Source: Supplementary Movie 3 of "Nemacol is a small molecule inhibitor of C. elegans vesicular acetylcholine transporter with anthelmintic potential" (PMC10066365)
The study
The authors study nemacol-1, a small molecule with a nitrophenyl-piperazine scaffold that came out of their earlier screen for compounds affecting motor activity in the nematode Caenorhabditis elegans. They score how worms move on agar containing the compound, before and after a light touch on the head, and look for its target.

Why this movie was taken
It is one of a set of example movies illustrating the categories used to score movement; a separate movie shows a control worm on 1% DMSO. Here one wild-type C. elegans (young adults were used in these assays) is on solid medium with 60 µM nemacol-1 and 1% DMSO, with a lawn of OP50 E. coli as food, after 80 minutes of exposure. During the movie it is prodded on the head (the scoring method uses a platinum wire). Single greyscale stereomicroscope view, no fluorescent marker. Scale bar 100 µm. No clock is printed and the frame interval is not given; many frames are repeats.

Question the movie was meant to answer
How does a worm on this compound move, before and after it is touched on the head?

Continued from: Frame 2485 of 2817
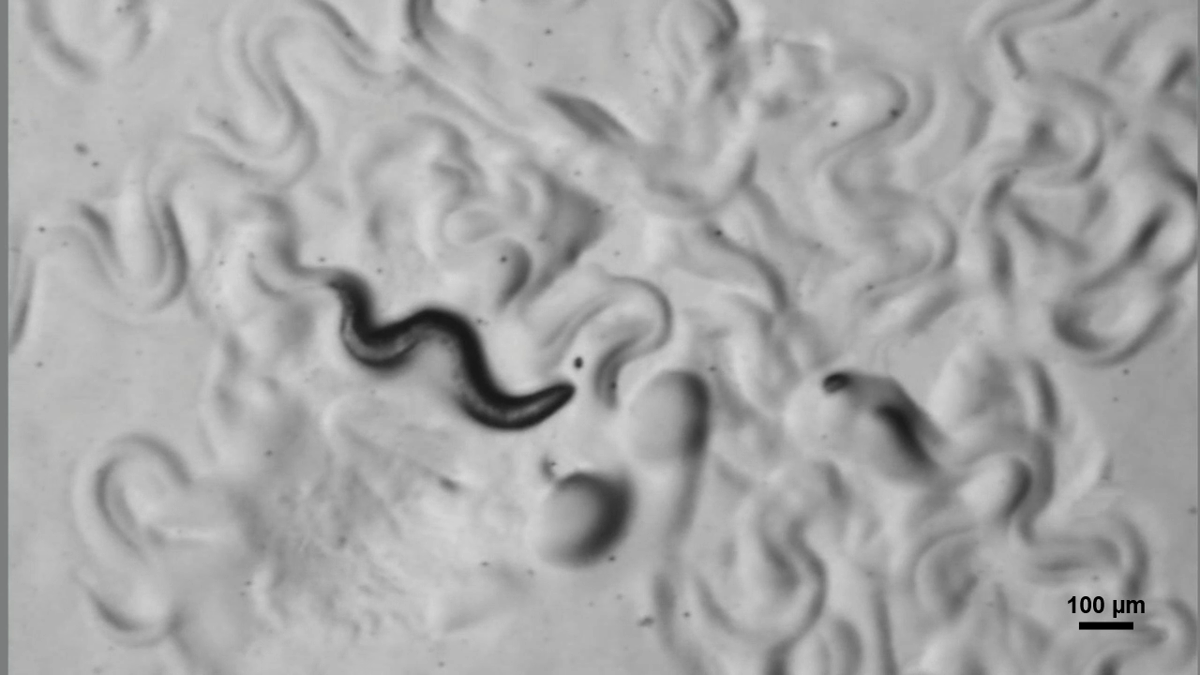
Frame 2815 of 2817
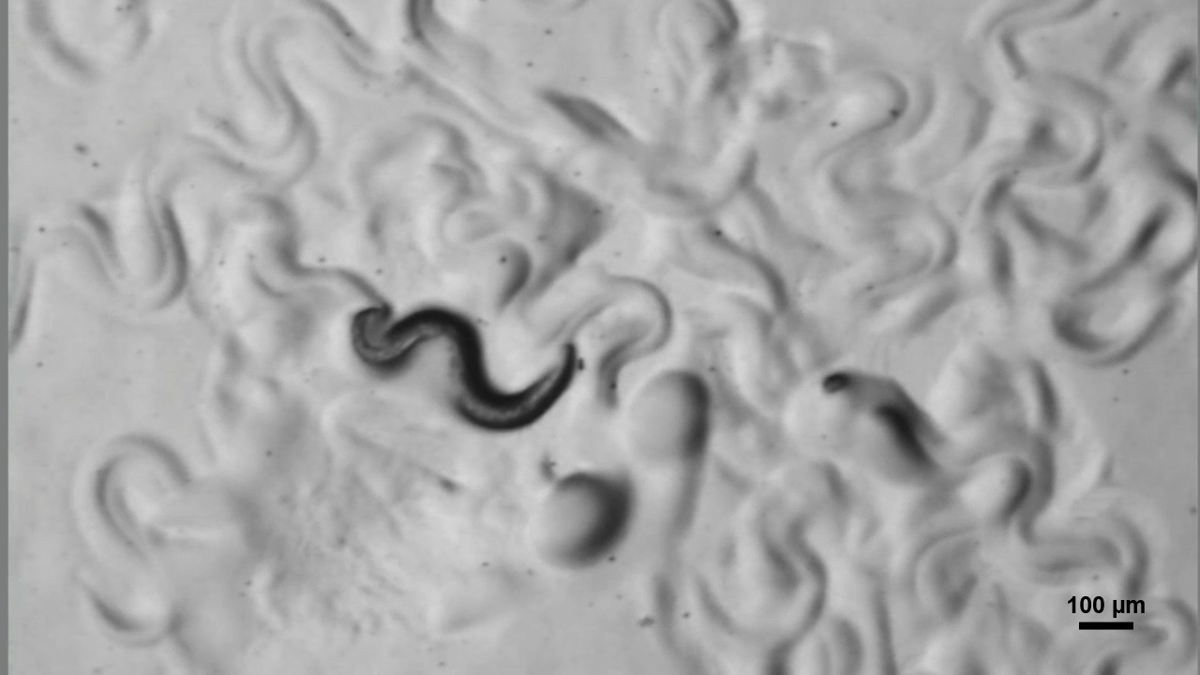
The worm ends the movie creeping slowly forward, still without backing. The probed end, probably the head, curls further into the bend it had begun and advances until its tip lies beside a speck on the lawn. The thin end, probably the tail, withdraws headward, exposes a furrow behind it and folds into a tight hook. The mid-body bends stay nearly fixed while the body slides through them, so this is now better read as weak forward movement than as a simple pull from head curvature. B-type motor neurons are probably driving it, at low amplitude; travel is only a small part of a body length.

Body-wall muscles at both ends can therefore still change curvature, so the failed touch response is not explained by complete paralysis. Spontaneous backing, seen earlier, makes a reversal circuit permanently unable to run unlikely, though its drive may have declined since then. Faulty sensing, weak command signalling and reduced motor output all remain possible, and one worm cannot identify nemacol-1's target.

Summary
C. elegans crawls by contracting dorsal and ventral body-wall muscle in travelling waves, with cholinergic motor neurons exciting one side and GABAergic neurons relaxing the other. B-type neurons drive forward movement and A-type backing. In untreated worms, head touch excites ALM and AVM, which recruit the backward command interneurons AVD and AVA (PMC3614513). No frame interval is given and frames repeat, so frame numbers only give order.

The worm first slid slowly, probably forward, by about a tenth of a body length (1–355), then backed in coordinated bends (about 520–997) with no tool in the field. Backing stalled near 1033, resumed with poor progress by 1387, and faded into a flexed near-pause by 1597. The tool approached at about 1530–1699 and was worked repeatedly over the probable head from about 1731 to 2116. It met the head tip in plain view near 2119, and was pressed at the head again at about 2146–2171. No reversal followed. The head was displaced, and the tail crept headward by roughly a tenth of a body length across the prodding. After the tool left (by about 2216), the head bent and the body crept slightly forward (to 2815), ending with a tightly hooked tail. Drive to the muscles therefore persisted, but the touch response looked weak or absent. Neuron-level assignments are inferred, not seen.

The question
Largely answered for this one worm. Before prodding, it moved slowly and intermittently, yet produced coordinated bends and a sustained run that was probably backing (520–997, 1033–1387), then nearly stopped (1597). During repeated prodding it did not back away (1731–2171), even when the tool visibly met its head (2119, 2146–2161). Afterwards it only curled its head and crept a fraction of a body length forward. In the companion DMSO movie, the worm crawls several times farther per frame, if the two play at the same rate. After the tool has touched its head it backs through successive bends, then turns deeply and crawls away. Touch-evoked backing is thus probably impaired here without complete paralysis. The authors' legend likewise files this worm as "Punc", apart from the worms they call paralysed, which are described as not moving before or after touch. The movie cannot show whether sensing, command signalling or motor output fails, or identify the target.

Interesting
1. The worm backed before prodding but not when prodded. Touch input may be weakened, or backing drive may tire or fluctuate. The head was also held in a deep bend for most strokes, and in untreated worms turning-associated neurons suppress touch-evoked reversals (PMC10617738); the last prods, on a straight head, argue against this as the whole explanation. Moderate confidence. Test by recording calcium in ALM/AVM, AVA and A-type neurons during calibrated touch, and by activating AVA optogenetically on the compound.

2. The head was kinked by the tool (1927), then straightened under it and stayed straight (2081–2252), suggesting low tone rather than rigid contraction. Low to moderate confidence, because pushing or agar adhesion may explain it. Muscle calcium imaging, aldicarb and levamisole sensitivity, and evoked-current recordings could separate reduced acetylcholine release from a muscle defect.

3. The ends changed curvature while mid-body bends barely travelled (1033, 1597), and the tail ended tightly hooked (2815). Wave propagation may be failing even though local bending survives. Low confidence, since untreated worms pause too. Test by tracking curvature along many worms across doses and after washout, against DMSO controls.

